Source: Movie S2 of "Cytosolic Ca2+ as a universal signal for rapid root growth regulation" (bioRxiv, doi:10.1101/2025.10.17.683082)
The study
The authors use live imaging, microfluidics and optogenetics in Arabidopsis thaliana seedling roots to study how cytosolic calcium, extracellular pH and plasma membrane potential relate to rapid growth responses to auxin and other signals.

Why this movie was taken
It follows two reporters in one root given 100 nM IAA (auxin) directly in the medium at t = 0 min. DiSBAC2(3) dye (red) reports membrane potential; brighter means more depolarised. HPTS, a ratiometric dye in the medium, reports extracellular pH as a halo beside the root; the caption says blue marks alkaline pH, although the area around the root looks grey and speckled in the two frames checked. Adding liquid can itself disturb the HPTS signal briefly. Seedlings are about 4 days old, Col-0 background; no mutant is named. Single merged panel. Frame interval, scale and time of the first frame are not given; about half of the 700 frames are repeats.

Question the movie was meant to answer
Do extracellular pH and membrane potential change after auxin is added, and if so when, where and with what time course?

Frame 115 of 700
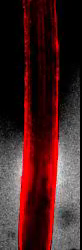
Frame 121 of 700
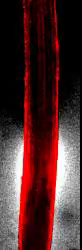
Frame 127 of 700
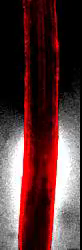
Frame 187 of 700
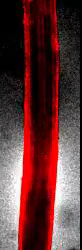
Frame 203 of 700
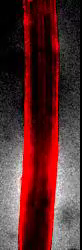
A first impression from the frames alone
Surface pH rises, undershoots and rises again in one root without a second visible addition. Seen: the halo saturates by about 121-127, clears, and near 300-340 the lower medium is darker than before the disturbance with almost no surface rim. A two-sided halo then regrows to above its starting brightness. Established: root alkalinisation by auxin is usually described as persisting while auxin is present, and TMK1-activated AHA2 pumping opposes it. Inference: the lower cells may stop net H⁺ uptake, or briefly reverse it, before a slower auxin phase. A touch or addition transient followed by auxin action, or a damped oscillation, would look similar. The notes report the sequence; the loss of the resting halo at the minimum is the part that a simple decaying transient does not predict.

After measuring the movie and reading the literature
Root alkaline halo flares, shrinks, then returns
In one root given auxin, the alkaline halo beside the transition zone flares, shrinks below its starting strength about three minutes later and then regrows; the paper's supplementary graph of what appears to be the same root already shows this, with a milder dip, and the only other root filmed for pH does not show a clear dip.

The decisive tests of cause, a mock addition, the raw pH ratio and mutant traces from the transition zone, could not be run: none is in the available movies. The undershoot is seen in 1 of 2 roots filmed for pH, so the claim is limited to this root.

Around the transition zone of a resting Arabidopsis root sits an alkaline halo. Auxin-containing liquid arrives at frames 107-111, marked by a dark disc and medium sweeping in from the right. The halo flares, clips the display near frame 127, fades to its weakest at about 287-305 and regrows by about 430-490. Near-surface minus far-field brightness runs from 44 to 86, down to 6, then up to 52, on both flanks. Bath drift therefore does not explain the trough.

Two parts of the description need trimming. The far field itself rose from 50 to 120, so the regrown halo's greater brightness is partly bath; whether the halo truly exceeds its start depends on the display's black level. The near disappearance is also partly display: the movie shows clipped grey intensity, not the normalised ratio.

Supplementary Fig. S1B, normalised to distal medium, already plots the same curve: about 1.13, a peak of 1.285 at 0.4 min, 1.07 at 2.7 min and 1.14 at 5.1 min. The root in Fig. S1D matches the movie's outline. The curve correlates 0.90 with this movie and 0.70 with the other root. About half of the normalised halo persists at the trough, so a stop or reversal of H+ uptake is not shown; a temporary weakening is the modest inference. The text describes the burst, its decline and the slower elongation-zone rise without remarking on undershoot or regrowth.

The likeliest account is those two responses in succession. The elongation side turns from acidifying to alkalinising near frame 349, as the halo regrows. Light-driven Ca2+ entry gives a burst near the tip and a slow rise above it without added liquid, though no second rise near the tip. afb1 and cngc14 lack the large elongation-zone rise.

Against generality: Movie S1 shows the burst but its gradient never falls clearly below baseline, although one flank's ratio does. Averages show no undershoot by 3 min, and untreated roots show fluctuating halos (PMC10414970). Nothing in the observation is new beyond Fig. S1B.

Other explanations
1. Display and bath effects deepen the trough. FOR: grey intensity with blacks clipped, far field swings 50-159-52-120; Fig. S1B dip is shallower. AGAINST as whole account: dip survives subtraction and normalisation. Contributes 0.8; whole effect 0.05.
2. Handling or mixing. FOR: visible addition; S4 legend calls the initial sharp HPTS rise an artefact; no mock pH trace. AGAINST: that artefact lasts seconds; a mock preceded the experiment; afb1/cngc14 stay low in the elongation zone. 0.15.
3. Spontaneous fluctuation or damped oscillation of the alkaline domain, known in untreated roots (PMC10414970). FOR: no clear undershoot in Movie S1. AGAINST: two-sided and timed after addition; the wild-type elongation-zone mean also dips near 6 min and rises again (Fig. S7A), though in a different zone. 0.15.
4. True reversal of net H+ flux: gradient about zero or slightly positive at trough, Fig. S1B 1.07. 0.05.
5. A TMK1/AHA pump phase as contributor to the trough: untested, 0.15 (may overlap with the best account).

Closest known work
Source preprint Fig. S1B (opened): same waveform, apparently the same root; shallower trough, second peak equal to baseline.
Nearest other paper opened (passages): PMC10414970, Serre et al. 2023 eLife. The alkaline transition-zone domain depends on AUX1-AFB1-CNGC14, fluctuates in untreated roots and disappears on the upper flank after gravistimulation; tmk1, tmk4 and abp1 steady profiles resemble wild type. Same: halo strength is labile and set by rapid auxin response. Differs: no burst-trough-regrowth after an auxin step in the passages read.
Left as new: nothing in the observation; only an untested remark that the regrowth coincides with the elongation side turning alkaline.
Seen only as search results, not opened: PMC5862985, PMC10264606, PMC11427834.

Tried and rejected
Far-field drift as the whole explanation: rejected, gradient still falls from 43.7 to 6.4. Flux reversal: not shown. Hidden second addition: none found before the late event at 679-683. Splices at 251 and 501: 250-frame spacing suggests keyframes. Undershoot in Movie S1: absent by difference on both flanks although burst and addition dip are detected; right-flank ratio falls below start. My earlier statement that the regrown near/far ratio is below its start was withdrawn: it depends on black level. Other Fig. S1B zones fitted movie rows less well (best 0.79, 0.73, 0.42 for zones 0, 100, 150), so row-to-zone mapping is uncertain. Six literature searches surfaced no paper whose title or opening describes a transition-zone trough; absence from search is weak evidence.

